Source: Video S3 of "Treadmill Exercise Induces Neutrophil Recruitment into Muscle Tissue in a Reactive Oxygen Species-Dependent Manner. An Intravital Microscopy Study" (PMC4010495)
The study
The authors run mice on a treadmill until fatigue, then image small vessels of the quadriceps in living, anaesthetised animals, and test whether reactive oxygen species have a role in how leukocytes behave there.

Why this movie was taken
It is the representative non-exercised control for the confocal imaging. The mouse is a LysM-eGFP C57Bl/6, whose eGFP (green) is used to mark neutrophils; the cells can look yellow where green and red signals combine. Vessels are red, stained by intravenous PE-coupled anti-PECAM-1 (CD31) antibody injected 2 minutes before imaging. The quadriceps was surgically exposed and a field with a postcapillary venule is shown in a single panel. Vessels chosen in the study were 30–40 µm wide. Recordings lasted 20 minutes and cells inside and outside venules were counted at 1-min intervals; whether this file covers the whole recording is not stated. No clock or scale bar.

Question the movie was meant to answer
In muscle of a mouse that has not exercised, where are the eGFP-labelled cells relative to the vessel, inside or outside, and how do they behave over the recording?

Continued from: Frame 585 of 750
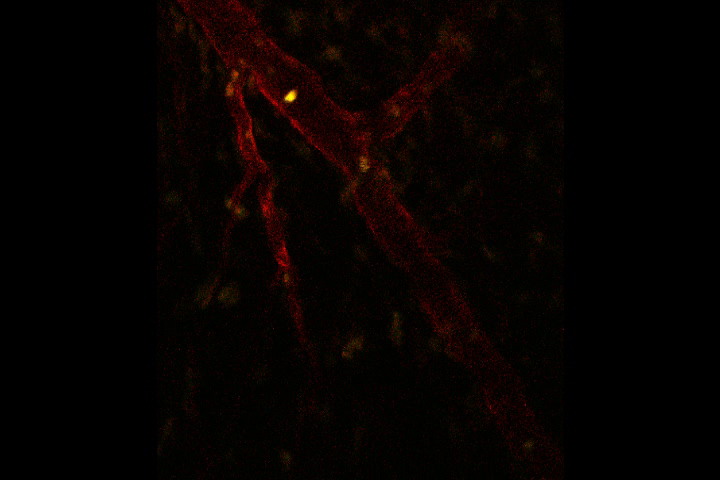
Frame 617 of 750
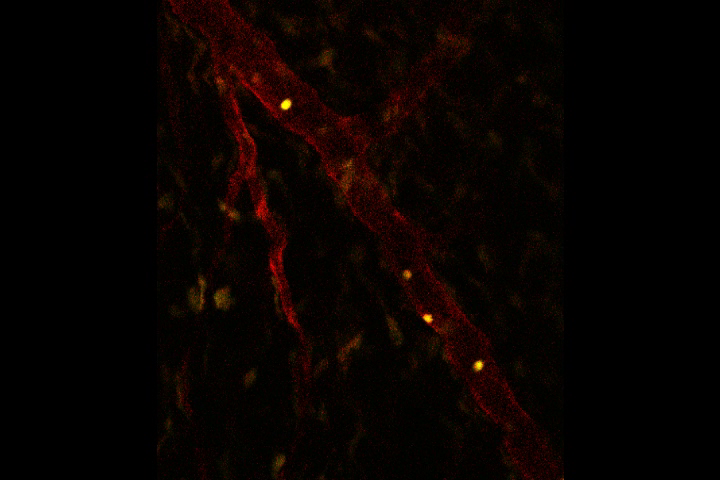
Neutrophils are rolling steadily up the lower trunk, and this is the clearest sequence of it so far. A loose trio moved through the lower trunk with almost unchanged spacing, each cell advancing about two vessel widths in the last step. Cells ahead took similar steps through the junction into the upper trunk. If the file spans the full 20 minutes at even speed, that is very roughly 10 µm/s, plausible for selectin-dependent rolling under shared shear and far too fast for crawling.

The bright upper-trunk neutrophil is not the earlier one held in place: that cell probably moved on downstream, the site emptied, and newcomers followed from the junction. The trio member now against the lower wall arrived with the others, so its contact need not mean integrin arrest.

The narrow branch gains no clear bright neutrophil. Bodies between vessels brighten as focus shifts but keep their places, with no visible crossing, so these neutrophils remain intravascular.

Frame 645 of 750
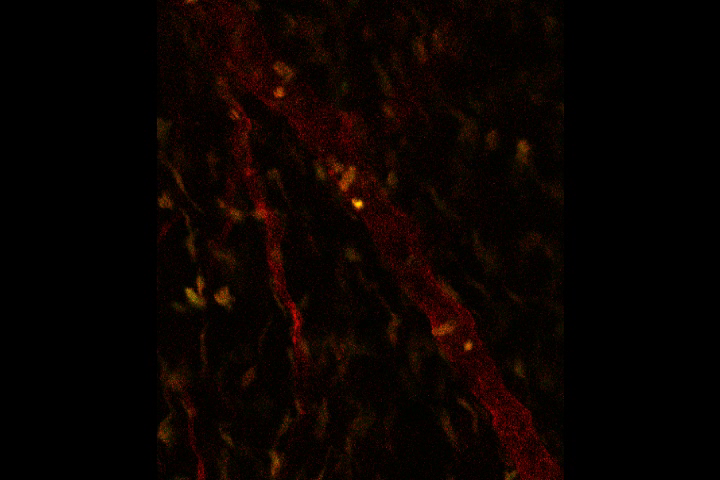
Neutrophils move through the venule like a conveyor belt: each rolling group passes through the junction and a new one follows. The earlier trio reached the junction, then the upper trunk, keeping its order and advancing about two vessel widths per new scan. A second loose group then came up the lower trunk at much the same pace. Repeated, similar steps in separate groups support steady selectin-dependent rolling without lasting integrin arrest. The neutrophil now against the wall just below the junction also arrived this way, so its contact is brief so far.

The narrow branch has received a neutrophil again. It shifted two or three cell lengths toward the trunk, roughly a quarter of the trunk step if it is one cell, perhaps because flow is slower or wall contact tighter there.

The irregular body at the junction stays put as different neutrophils pass, fitting a wall-associated resident. More bodies appear across the tissue as the vessel dims, suggesting focus drift toward the crowded depth. No neutrophil visibly crosses the endothelium.

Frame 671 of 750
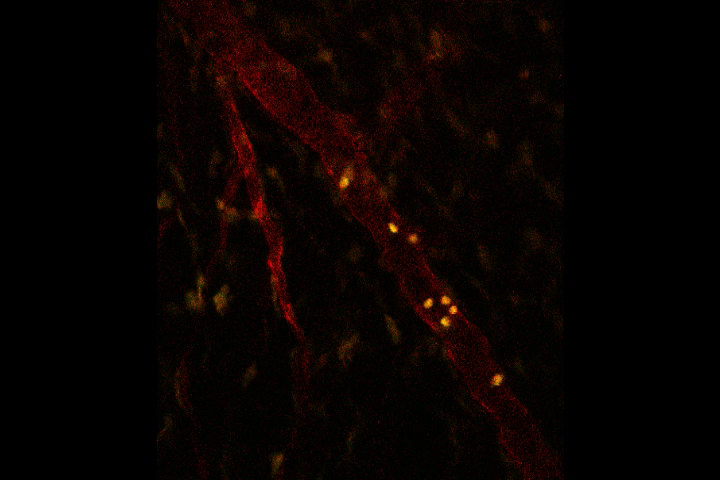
The venule delivers another burst of neutrophils up the lower trunk, the densest recent group, and it keeps moving. After the field briefly dimmed, a close pair, then a loose trio with four more cells behind, came up from the far end. In the last step the four advanced two to three vessel widths, still together though slightly rearranged, while a likely matching trio ahead spread out toward the junction. Similar speeds again fit selectin-dependent rolling under shared shear; the clustering probably reflects uneven upstream supply, although rollers can also help capture one another.

The neutrophil against the wall below the junction was soon gone, confirming brief contact. Another bright cell now overlaps the fixed body there, probably a passing roller rather than an arrested cell.

The narrow branch is clear of bright neutrophils again, so the one near its opening probably drained into the trunk. The bodies between vessels dim as the anti-PECAM-1 outline sharpens, consistent with refocusing, and no neutrophil visibly crosses the endothelium.

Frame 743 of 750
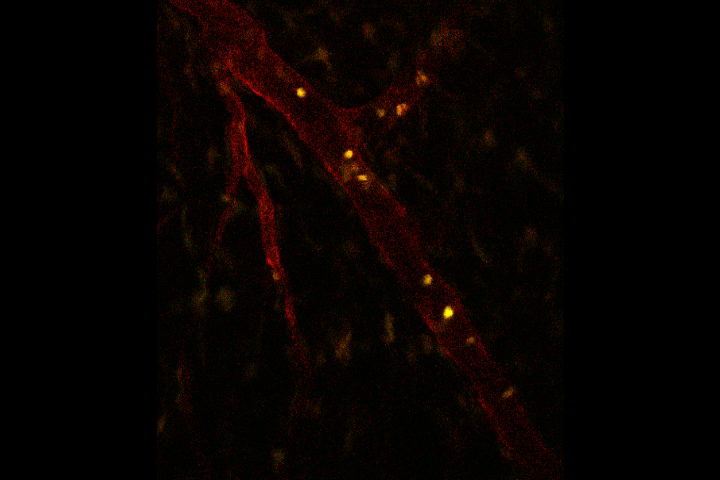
The resting venule clears its dense neutrophil burst, runs almost empty, then refills from two feeders, so the cells are passing through without accumulating. The tight group of four stayed recognisable as it moved to just below the junction, then past the junction, then into the far upper trunk, covering two to three vessel widths in each new scan. That even pace through a confluence, with neighbours keeping together, fits selectin-dependent rolling under shared shear. The supply then thinned to scattered cells or pairs. Now cells occupy the lower trunk, junction and upper trunk, with about three in the broad branch, which again suggests bursty delivery.

The bright cell overlapping the fixed junction body left while that body remained, confirming it as a passer-by; later neutrophils there also moved on.

The narrow branch shows only one small, weak new spot, too brief to interpret. Bodies between vessels largely keep their places, and no neutrophil visibly crosses the endothelium. Near the movie's end, this control shows trafficking with temporary holds and a few slow cells, but no visible emigration.

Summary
This resting venule works as a conduit. Neutrophils enter from the lower trunk, broad branch and narrow branch, and leave through the upper trunk, a direction visible from the first scans. About a dozen lay within the anti-PECAM-1 outline at frame 1, but the trunk repeatedly emptied and refilled, holding only three bright cells at frame 201 and a new loose group at 373. Most trunk cells advanced about 100 pixels, or two to three vessel widths, in each new scan, often in groups that kept their spacing (399–425, 617–691). The file holds 113 distinct scans; if it spans 20 minutes and the trunk is 30–40 µm wide, this is roughly 7–9 µm/s, which fits selectin-dependent rolling, although no adhesion molecule that drives it was imaged. Thin streaks were probably free-flowing cells. A few cells held. One stayed at the narrow branch's mouth through about the first 20 scans, another inside that branch from about frame 101 to 201 before leaving, and one on the lower-trunk wall at 293–325. The eGFP-positive bodies crowding frame 571 belonged to another depth, since the vessel plane was back by 585. By frame 743 several neutrophils again occupied the trunk and broad branch.

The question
Bright, compact eGFP-positive cells, probably neutrophils, are nearly all inside the vessel: superimposed over the whole movie, they fill the vessel outlines and almost nothing else. Most roll through; a few hold, some long enough to count as adherent by the study's 30-s rule if the file spans 20 minutes, and the lower-trunk one then detached. No crossing and no build-up of bright cells beside the wall is visible. The answer is clear for most bright cells but partial overall. Dim eGFP-positive bodies do lie outside, largely fixed and probably resident macrophages or autofluorescence; the bright lobed cell at 571 sits where such bodies were visible from the start. Focus drift, a single plane and spaced scans could hide a rare exit or brief arrest. The movie alone cannot show how exercise changes this.

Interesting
1. Neutrophils arrive in bursts and loose groups (frames 519, 617–743). Uneven upstream supply, or rollers helping capture others, could explain this. I am fairly sure of the bursts, unsure of the cause. Surgical exposure may itself supply the rolling: in exteriorised cremaster muscle it induces P-selectin-dependent rolling [PMC4396399]. Faster imaging with labelled plasma, and P-selectin or PSGL-1 blockade, would test this.

2. A dim cell in the narrow branch stayed put until about frame 241, then crept some four cell lengths to the mouth by about 585, roughly a hundred times slower than the rollers. Neighbouring bodies did not move, so I am confident that it moved, but not of what it is or whether it lay inside or outside the endothelium. On the same 20-minute assumption its pace is about 3 µm/min, below the 9–17 µm/min reported for patrolling monocytes in venules [PMC5742122], so a crawling neutrophil, a slow monocyte or a perivascular macrophage all remain possible. Ly6G labelling, a CX3CR1 reporter, and LFA-1 or Mac-1 blockade during z-stack tracking would separate these.

3. Many eGFP-positive bodies occupy another depth (frame 571). They may be connective-tissue macrophages that could be miscounted as emigrated neutrophils. I am confident of the depth change, moderately so of the identity. Z-stacks with Ly6G and F4/80 or CD206 staining, plus eGFP-negative littermates to measure autofluorescence, would test it.

